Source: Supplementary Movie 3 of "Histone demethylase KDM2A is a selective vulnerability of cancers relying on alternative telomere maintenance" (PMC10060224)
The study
The authors use CRISPR/Cas9 to inactivate chromatin regulators, including the histone demethylase KDM2A, in human cells that maintain telomeres by alternative lengthening (ALT) or by telomerase, and test the effects on growth and cell division.

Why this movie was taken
It is the control for the KDM2A-targeted ALT#2 cells. ALT#2 is an ALT-immortalized line derived from large T-transformed, ATRX-depleted human IMR90 lung fibroblasts. These cells carry a non-targeting guide RNA (sgCtrl). GFP-H2B (green) labels histone H2B and so shows chromatin; it is overlaid on a grey transmitted-light view of the cells. Single panel. Cells were synchronized in G2 with thymidine and then the CDK1 inhibitor Ro-3306, which was washed out before filming. The methods state images every 5 min for 8 h; the red clock, top left, starts at zero, but its units are hard to read and the length of this clip is unsure. The yellow dashed square marks the site of the mitotic event(s) to follow. Scale bar 100 µm.

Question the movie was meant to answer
What happens to the chromatin and the cells in the marked square after release from the G2 block?

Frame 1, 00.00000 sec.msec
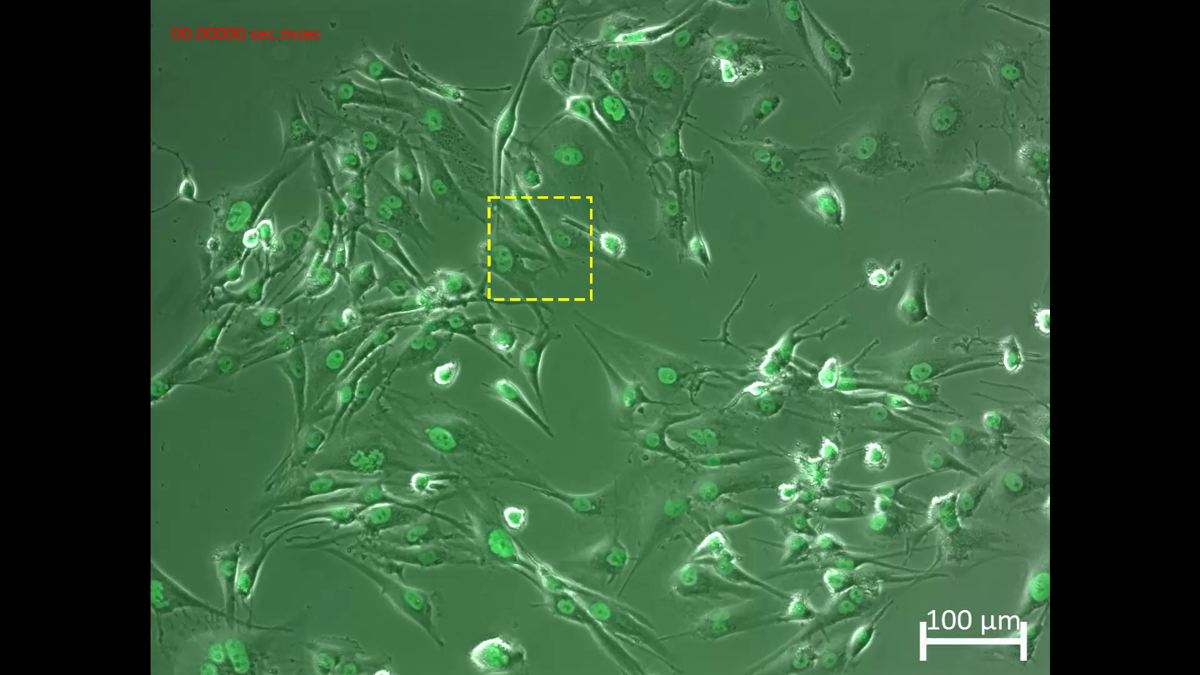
These fibroblast-derived cells are poised at the G2/M border, with replicated chromosomes still decondensed inside intact nuclei. Ro-3306 blocks CDK1, the kinase that with cyclin B drives condensin loading, lamina breakdown and spindle assembly. Once it is washed out, CDK1 can reactivate, and cells normally round up, align their chromosomes, cleave cohesin when the spindle checkpoint is satisfied, and divide. ALT cells copy telomeres by recombination between them, which could leave sister chromatids entangled and in need of resolution before anaphase. The sgCtrl cells keep KDM2A, so they set the baseline for how ALT#2 chromatin separates and nuclei re-form.

In the marked square, a flat, well-spread cell has a large oval nucleus with smooth GFP-H2B and dark nucleolar gaps. Two neighbours, one of them spindle-shaped, have smaller, fainter nuclei, and a cell above sends a thin process down into the square. Persisting nucleoli and adherent bodies indicate that none has visibly entered mitosis. H2B cannot by itself prove G2, since G1 nuclei can look alike.

The population is uneven: most cells are spread and in interphase, some are rounded and refractile, which could be mitotic, loosely attached or dying, and a few carry lobed or clustered nuclei. Those last probably record earlier faulty divisions, common in large T-transformed cells, and so predate this release.

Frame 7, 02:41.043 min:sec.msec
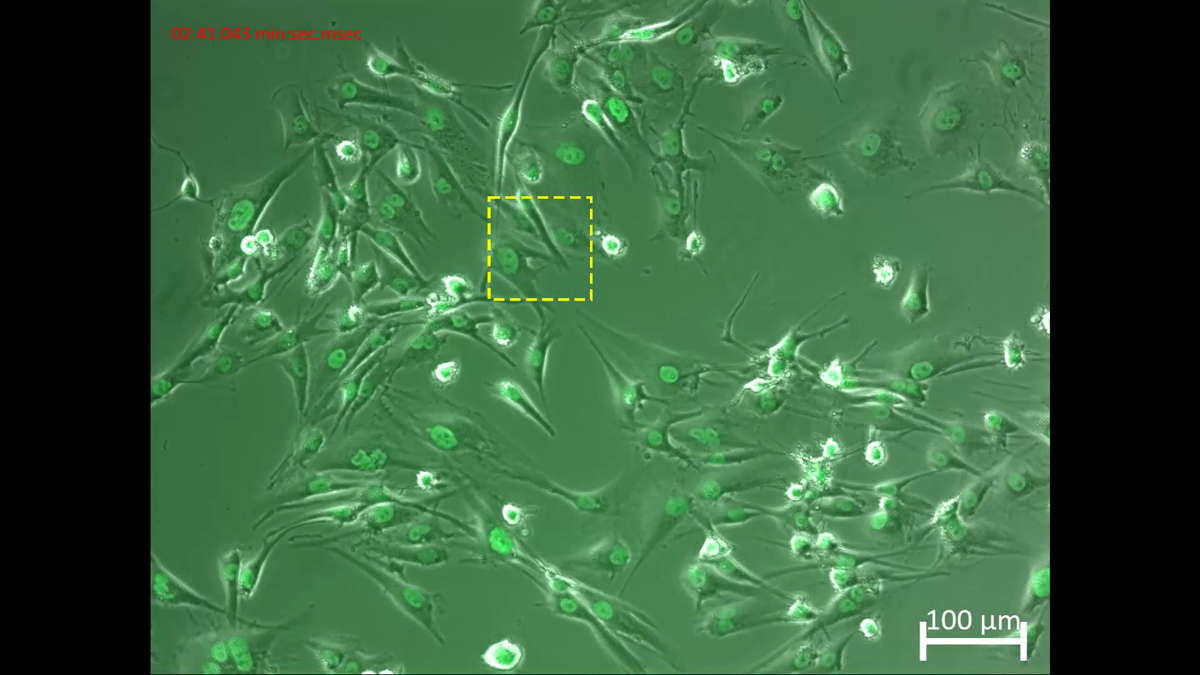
The cells in the marked square have still not visibly entered mitosis. The larger nucleus keeps its oval outline, smooth GFP-H2B and dark nucleolar gaps, and its body stays spread, so CDK1 activity there has probably not crossed the threshold for full condensation and envelope breakdown. The rounded cell just outside the square has withdrawn the long processes that flanked it.

Elsewhere, several cells have rounded or contracted. One upper-right cell has pulled in its pointed body and become a compact, refractile sphere around bright chromatin, and another rounded cell with a ragged edge has appeared among the spread cells up and left of the square. CDK1-driven loss of focal adhesions and rising cortical tension would explain this soon after washout. Without resolved chromosomes or a metaphase plate, detachment or blebbing death remains possible, especially for the ragged cells.

The next image comes under three minutes after the first, so this reshaping is fast, as expected if cortical tension and adhesion respond quickly to drug removal.

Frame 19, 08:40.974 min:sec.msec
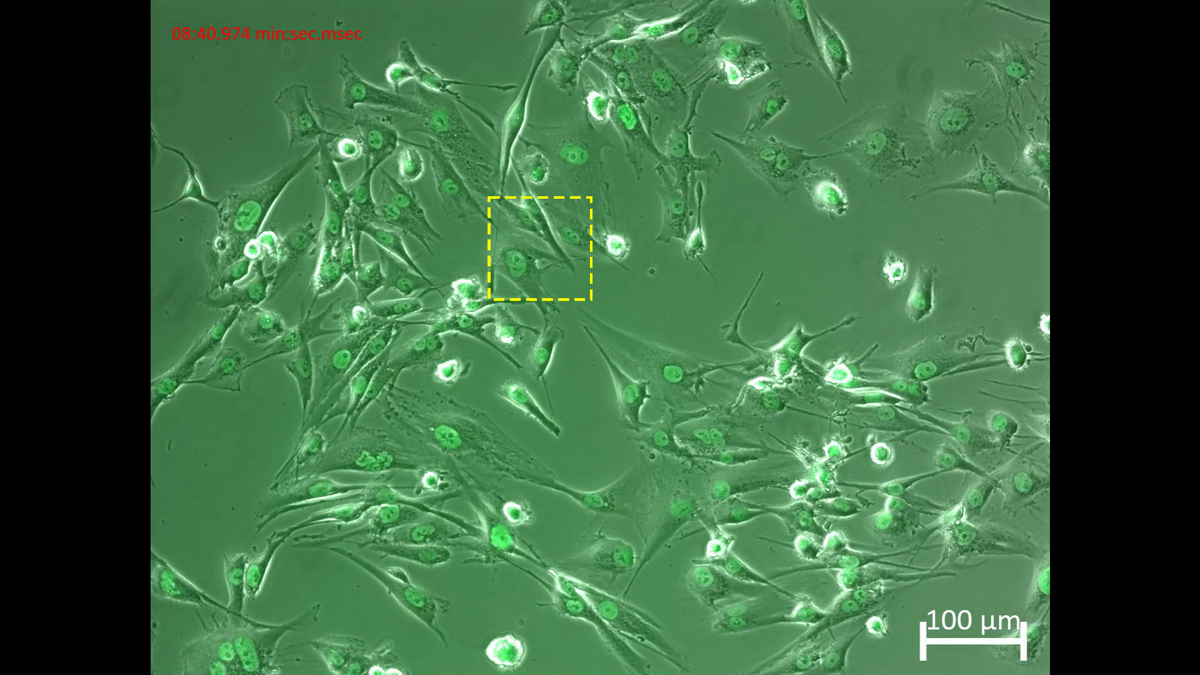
The marked cells remain in interphase: CDK1 has not yet driven visible mitotic entry here. The largest nucleus keeps a smooth oval edge around distinct nucleoli, and its cytoplasm stays spread; sharper focus probably makes the nucleoli clearer. The spindle-shaped neighbour that crosses the square, with its own nucleus, also stays flat.

Other cells are remodelling their adhesion and cortex. A cell above and to the right of the square has drawn up into a compact refractile body, and a pointed cell in the crowded right-hand group has become nearly spherical. The long, thin cell directly above the square is still stretched out. Reactivated CDK1 could cause the contraction by dissolving focal adhesions and raising actomyosin tension, but neither contracted cell shows a clear metaphase plate. A spiky round cell up and left of the square has smoothed, which fits a tightening cortex but not uniquely mitosis. Another in the right-hand group now looks flatter and more spread, so contraction is not universal.

Such mixed timing fits imperfect synchrony.

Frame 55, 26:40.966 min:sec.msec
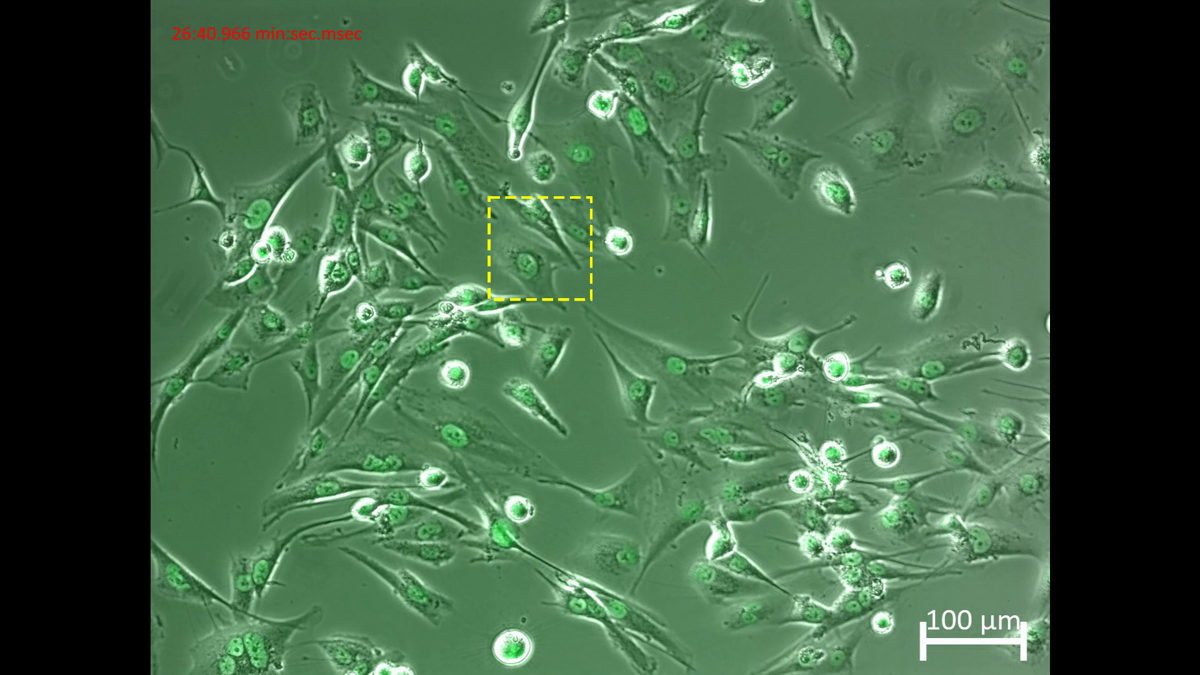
The marked cells are still in interphase: the large oval nucleus keeps its smooth rim and nucleolar gaps, and its body stays spread, so nothing suggests that CDK1 has yet driven full condensation or envelope breakdown.

The main change in the square comes from a neighbour. The elongated cell above had a thin process reaching down into it. The tip released, slid back and ended as a rounded bulb on the cell body. The cell's nucleus remains elongated, so this probably reflects adhesion loss and actomyosin pulling in a migrating cell's tail, though early mitotic rounding is possible.

Rounding continues elsewhere. A cell in the left-hand group has shortened into a swollen, refractile body, and a ragged cell below the square has become a smooth sphere around bright chromatin. Both fit rising cortical tension at mitotic entry, but I see no clear plate or separating chromatids. Meanwhile, a ragged cell just below and left of the square has smoothed and elongated, so rounding is not a one-way mitotic signal here. GFP-H2B looks dimmer alongside the background, so that is no evidence of chromatin loss.

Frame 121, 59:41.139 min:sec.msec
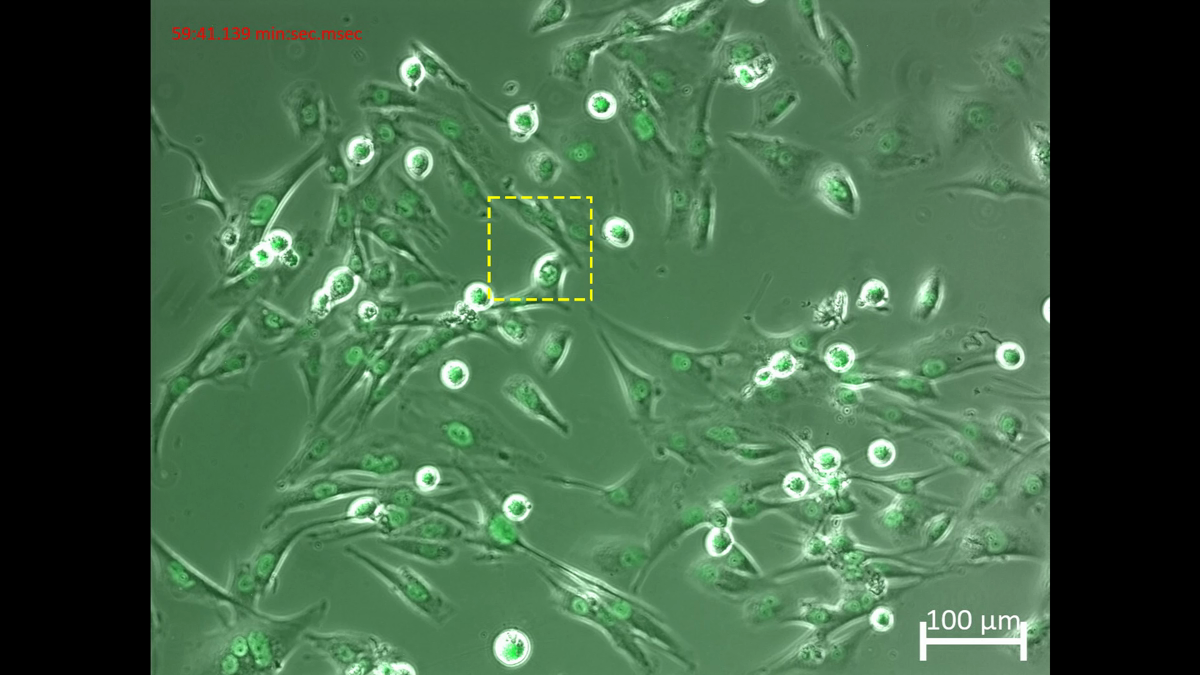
The marked cell has begun to round up, the first visible sign that it is probably entering mitosis. Its large nucleus lay in a flat body until the image at 0:56. Within the three minutes to this image, the cytoplasm drew in around it to form a compact, refractile body, still partly tethered at the lower edge of the square. CDK1 activity crossing its threshold would explain such a quick switch, by weakening focal adhesions while RhoA-driven actomyosin stiffens the cortex. GFP-H2B still surrounds dark gaps, with no resolved chromosomes or plate, so this is probably prophase at most. The spindle-shaped neighbour remains spread.

The cell above the square took longer, shortening steadily until it became a near-sphere with a small residual tip. My earlier preference for tail retraction in a migrating cell now looks less likely than rounding. Several neighbouring spheres are further on: their GFP-H2B has lost nucleolar gaps and drawn into compact masses with spiky edges, the clearest sign so far of condensed chromosomes. This staggered entry fits release from the G2 block with imperfect synchrony, although no cell clearly shows chromatid separation.

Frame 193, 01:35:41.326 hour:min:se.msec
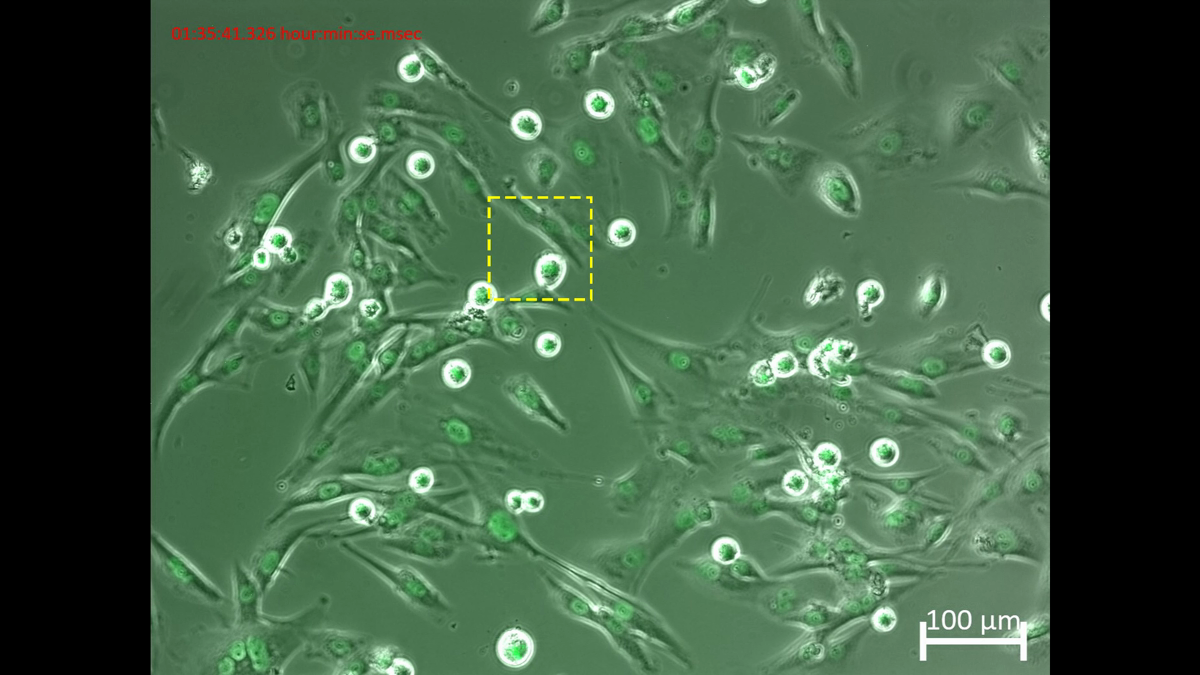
The marked cell has probably passed from prophase into prometaphase. Its cytoplasm has contracted into a taller, refractile body, and GFP-H2B has lost the dark nucleolar gap and drawn into a brighter, compact, irregular mass. Nucleolar disassembly and condensin-driven compaction under CDK1 would produce this. I see no plate or separated chromatids, so kinetochores may still be attaching while the checkpoint restrains anaphase. The cell below the square rounded within about 12 clock minutes.

The clearest division so far is in the lower centre: a sphere around one chromatin mass became two smaller, joined bodies between about 1:17 and 1:23, each with GFP-H2B signal. Control ALT#2 cells can therefore reach cytokinesis after release. In the right-hand group, a round cell's chromatin appears split just before its body becomes lobed and blebbed, which suits anaphase with an unstable cortex, though death is possible. At the far left, a long-processed cell collapsed into a ragged, refractile clump without visible division, probably detaching or dying.

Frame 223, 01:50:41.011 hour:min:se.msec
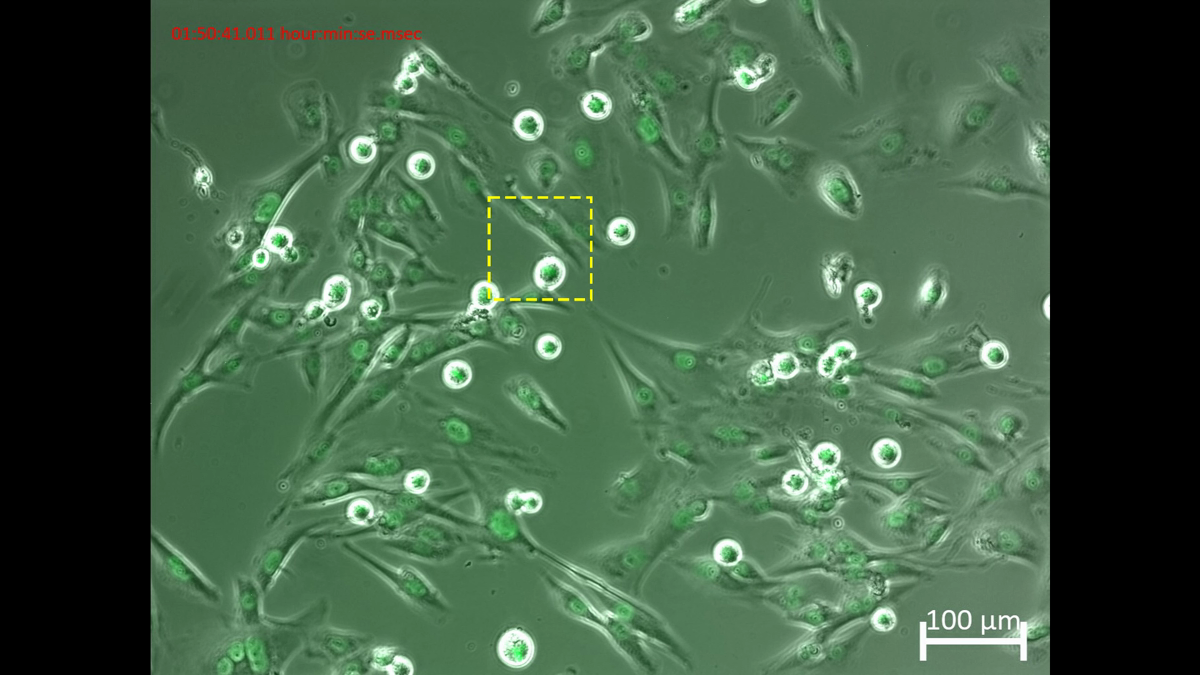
The marked cell is still held before anaphase. Its body has become rounder as the residual lower tether shortened, while GFP-H2B remains one compact, irregular mass with no clear plate or separation. About 50 clock minutes after it rounded, some kinetochores are probably still unattached or improperly attached, keeping the spindle checkpoint on and cohesin intact. A plate viewed face-on could also look like this.

Another control cell, at the upper left, has exited mitosis: it stayed spherical until about 1:44, was elongated by 1:47 and formed two small joined bodies by 1:50. That speed fits anaphase elongation followed by actomyosin-ring cleavage.

The blebbed cell in the right-hand group has smoothed into two adjoining lobes, each with GFP-H2B. Its blebs were therefore probably temporary cortical instability during cytokinesis, making death less likely than I allowed. The earlier lower-centre daughters remain rounded and joined, so neither has visibly respread. Most other spheres still hold a single chromatin mass, showing how variable the time to anaphase is.

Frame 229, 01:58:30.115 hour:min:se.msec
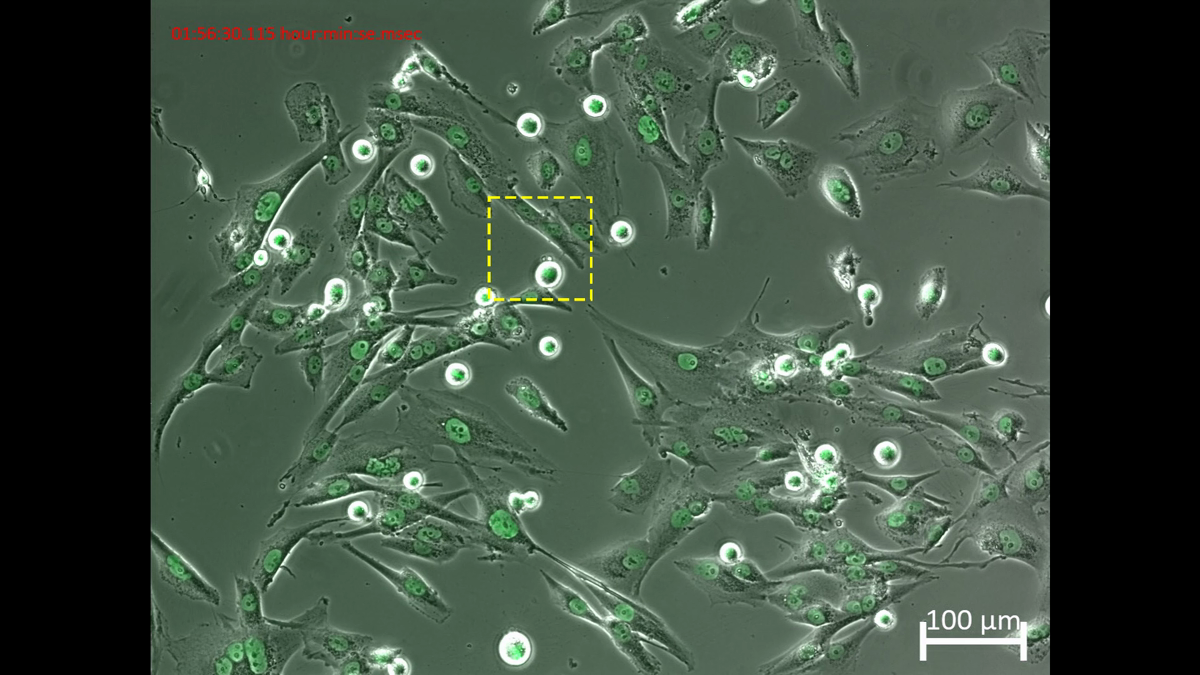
The marked cell is still held before anaphase, about an hour after it rounded: its body stays spherical around a single GFP-H2B mass, with no visible elongation or furrow. The focal plane has moved down to the flat cells, so the rounder, smoother look of chromatin in the spheres cannot be read as plate formation or decondensation. Its spindle-checkpoint arrest therefore remains an inference.

The sharper focus shows that most spread cells have intact, smooth-edged nuclei with distinct nucleoli, so much of this population has not visibly entered mitosis. They may have escaped synchronization, be lagging in G2 or be in G1, which H2B cannot separate. Several flat cells carry lobed or multiple nuclei, supporting the earlier inference of faulty divisions before this release.

The lower-centre, upper-left and right-hand pairs remain compact and adjoining. Respreading, which requires mitotic kinase activity to fall and adhesions to rebuild, is not yet evident, and I see no new division.

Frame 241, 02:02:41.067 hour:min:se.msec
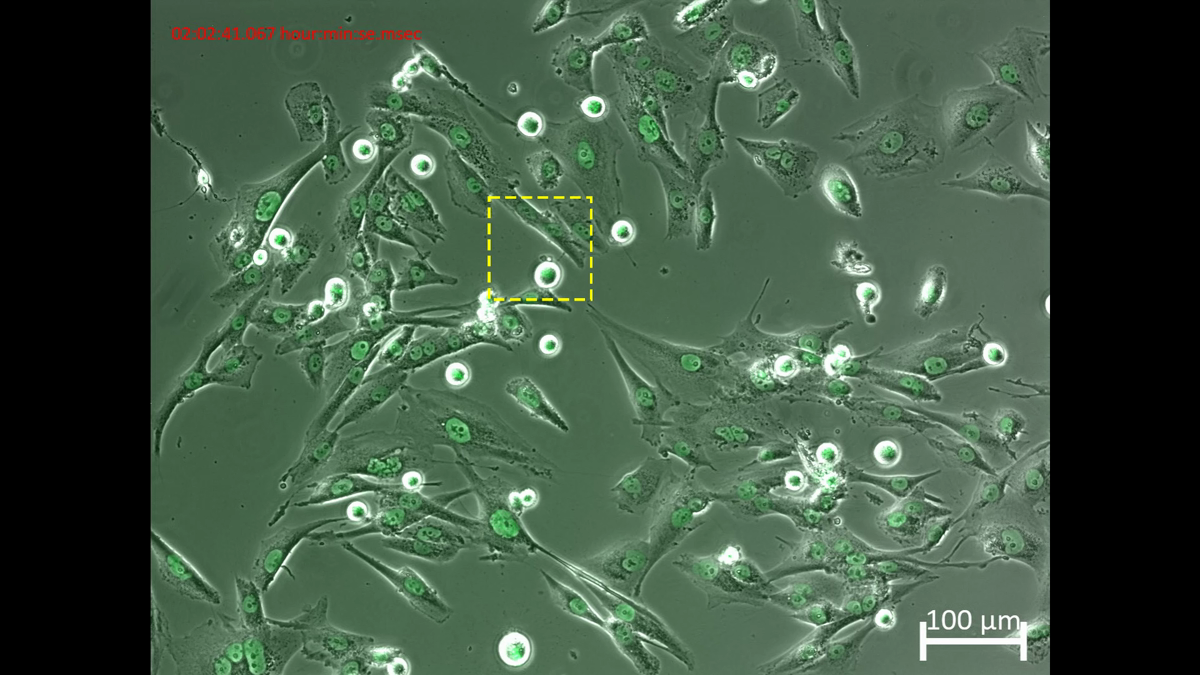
The marked cell stays in its probable prometaphase or metaphase hold, now a little over an hour after it rounded. Its cortex remains tense and spherical around one compact GFP-H2B mass, with no elongation, furrow or second chromatin mass. Cohesin has therefore probably not yet been cleaved, though the checkpoint itself is not visible.

Two neighbours changed abruptly. A small round cell at the lower-left corner of the square became a cluster of refractile knobs by the 1:59 image, and a sphere in the lower right-hand group turned ragged and bright by 2:02. A cortex that tears from its membrane under actomyosin pressure would bleb this way. In dividing cells this often accompanies anaphase and cytokinesis, as probably happened in the earlier right-hand pair, but apoptosis can look the same. I cannot resolve two chromatin masses in either, so neither counts as a division yet.

The earlier daughter pairs remain compact and unspread. The previous image's own clock appears to read 1:56:30, so this interval is about six clock minutes.

